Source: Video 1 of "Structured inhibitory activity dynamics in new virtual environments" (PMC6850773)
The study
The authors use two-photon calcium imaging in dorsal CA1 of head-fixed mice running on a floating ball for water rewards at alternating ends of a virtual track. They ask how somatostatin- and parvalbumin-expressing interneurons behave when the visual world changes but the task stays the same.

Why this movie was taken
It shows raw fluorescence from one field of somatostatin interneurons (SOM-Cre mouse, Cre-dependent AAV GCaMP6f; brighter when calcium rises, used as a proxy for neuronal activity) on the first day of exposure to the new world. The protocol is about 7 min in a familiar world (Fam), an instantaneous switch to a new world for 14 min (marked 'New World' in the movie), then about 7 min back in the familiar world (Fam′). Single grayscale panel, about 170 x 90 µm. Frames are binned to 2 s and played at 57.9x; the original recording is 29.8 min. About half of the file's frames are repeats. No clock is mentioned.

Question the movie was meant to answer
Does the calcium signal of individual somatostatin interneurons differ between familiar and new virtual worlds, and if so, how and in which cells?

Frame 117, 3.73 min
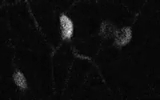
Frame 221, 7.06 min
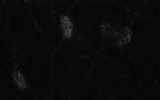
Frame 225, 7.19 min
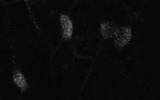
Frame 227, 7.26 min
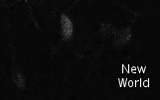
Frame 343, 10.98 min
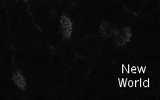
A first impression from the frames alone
Suppression begins only after one more full burst in the new world. Seen: calcium dips at 7.26 min. The upper cell then climbs to a familiar-world high at 7.58, and the lower-left cell and faint neighbour fire a full bout at 7.64. All are low by 7.77 and stay low for about 13 min. Established: GCaMP6f follows firing changes in well under a few seconds, so indicator lag does not explain the delay. Inference: the switch is detected only after some experience of the new track, perhaps part of a lap or a missed expectation, or a slow neuromodulatory or VIP signal builds up. The final burst could itself be a transient mismatch or arousal response.

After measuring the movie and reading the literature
Inhibitory cells quieten unevenly after a scene switch
At one sudden change of virtual world, three of four imaged hippocampal inhibitory cells went unusually quiet from the first images, yet two of these three and the fourth cell gave one last full-sized burst 20 to 25 seconds later before staying low, so the proposed shared delay in all four cells is not supported and the cause is untested.

What cannot be tested comes first. This movie has no position, speed or reward trace, no companion movie, and one switch sampled about every 3.9 s. Cause is therefore inference throughout.

Somatostatin interneurons in CA1 quieten when a mouse meets a new virtual world. The first reader proposed that all four cells do so only after one more full burst, because the change is detected late. The burst is real in three of four cells. The upper cell reaches 114 units at 7.58 min, and the lower-left and faint cells 61 and 39 at 7.64 min. They never reach those values again in the new world. The somatic peaks are ordinary for the familiar world; the upper cell's branches are in its top 2%. The lower-left and faint cells covary (r = 0.70), so these are about two events. Movement, saturation and repeated frames do not explain them.

The right-hand cell does not burst; its maximum of 32 lies below every comparable familiar window. Moreover, three of four cells (lower-left, faint, right) are unusually low at once: their first three samples lie below 111 of 111 familiar windows in each. The upper cell shows no such early drop, and the faint cell steps down over about 1.5 min. I therefore favour uneven onset, near the switch in three cells, interrupted by a residual bout in two of them (about 50%).

Several results count against this. The final peaks are full size. Whether the next bout was late depends on the threshold used. The upper and right cells had weakened before the switch. A pause in running followed by a restart would produce much of the same pattern (about 20%), since SOM activity correlates with forward speed; the right cell's silence is the main objection. A brief arousal burst over suppression (15%) and true delayed detection (12%) remain open.

The source paper's example traces already show mixed timing. In one PV mouse three of six cells drop at once and three decay over roughly 10-25 s. In a SOM mouse one cell stays high for about 10 s while neighbours fall; another mouse shows a transient about half a minute in, and another is prompt or gradual. The passages I read describe strong suppression upon transition and do not measure latency. A later study reports lower mean SOM activity in novel virtual worlds, without onset times in the passages read.

What is left is modest: does each cell's latency repeat across switches, and does it follow time, distance, reward or running?

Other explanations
1. The mouse paused or slowed at the switch, then ran on, with or without later suppression: about 20%. For: an unusually long quiet run in B, C and D followed by joint firing of B and C; mean correlation of SOM activity with forward speed is about 0.38 in Fam; A and D were falling before the label. Against: D stays low when B and C fire; in other animals behaviour-based models over-predict activity in New. Untested here.
2. Detection of the switch requires experience, with late onset in all cells: about 12%. For: 3 of 4 cells reach full size 20-25 s in and do not again in New. Against: D, 1 of 4, does not; B, C and D are low from the first samples.
3. Arousal or mismatch burst laid over immediate suppression: about 15%. For: A then B/C peak within 4 s; A's branches are in the top 2%; a transient about 25-35 s after the switch in SOM 2's upper cells. Against: somatic peaks are ordinary for Fam; D takes no part; SOM 2's position trace is erratic then.
4. Artefact: about 3%. No shift, saturation or repeats, and B, C and D change at label onset. Remaining limit: 3.9 s spacing despite the stated 2 s bins.

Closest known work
Nearest: PMC6850773 (source, opened). Same cells, switch and suppression, with uneven post-switch decline already plotted in example cells. It does not, in the passages I found, measure latency or mention a last burst.
PMC10808551 (opened by keyword): CA1 SOM cells lose mean activity in novel virtual worlds; the passages seen give means, not onset times.
Not opened: Sheffield 2017, Nitz and McNaughton 2004, Wilson and McNaughton 1993 (cited in the source as transient suppression) and Geiller 2020 (named).
Left as new: only the per-cell timing at this one switch.

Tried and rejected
All four cells burst: rejected, 3 of 4. Familiar-world high in A's soma: rejected. Low in all cells by 7.77 min: rejected for C. Early dip as an ordinary gap between bouts: rejected for B, C and D (each below 111 of 111 Fam windows) but not for A. Late arrival of the next large bout in B and C: depends on threshold, so not used as proof. Movement, saturation, repeated frames: rejected. Positive control: the same traces detect 20-29 Fam bouts in B, C and D (across cells at median or upper-quartile thresholds, 19 at the lowest) and their return from about 21.3 min in B and D. Searches for published interneuron suppression latency: none found.

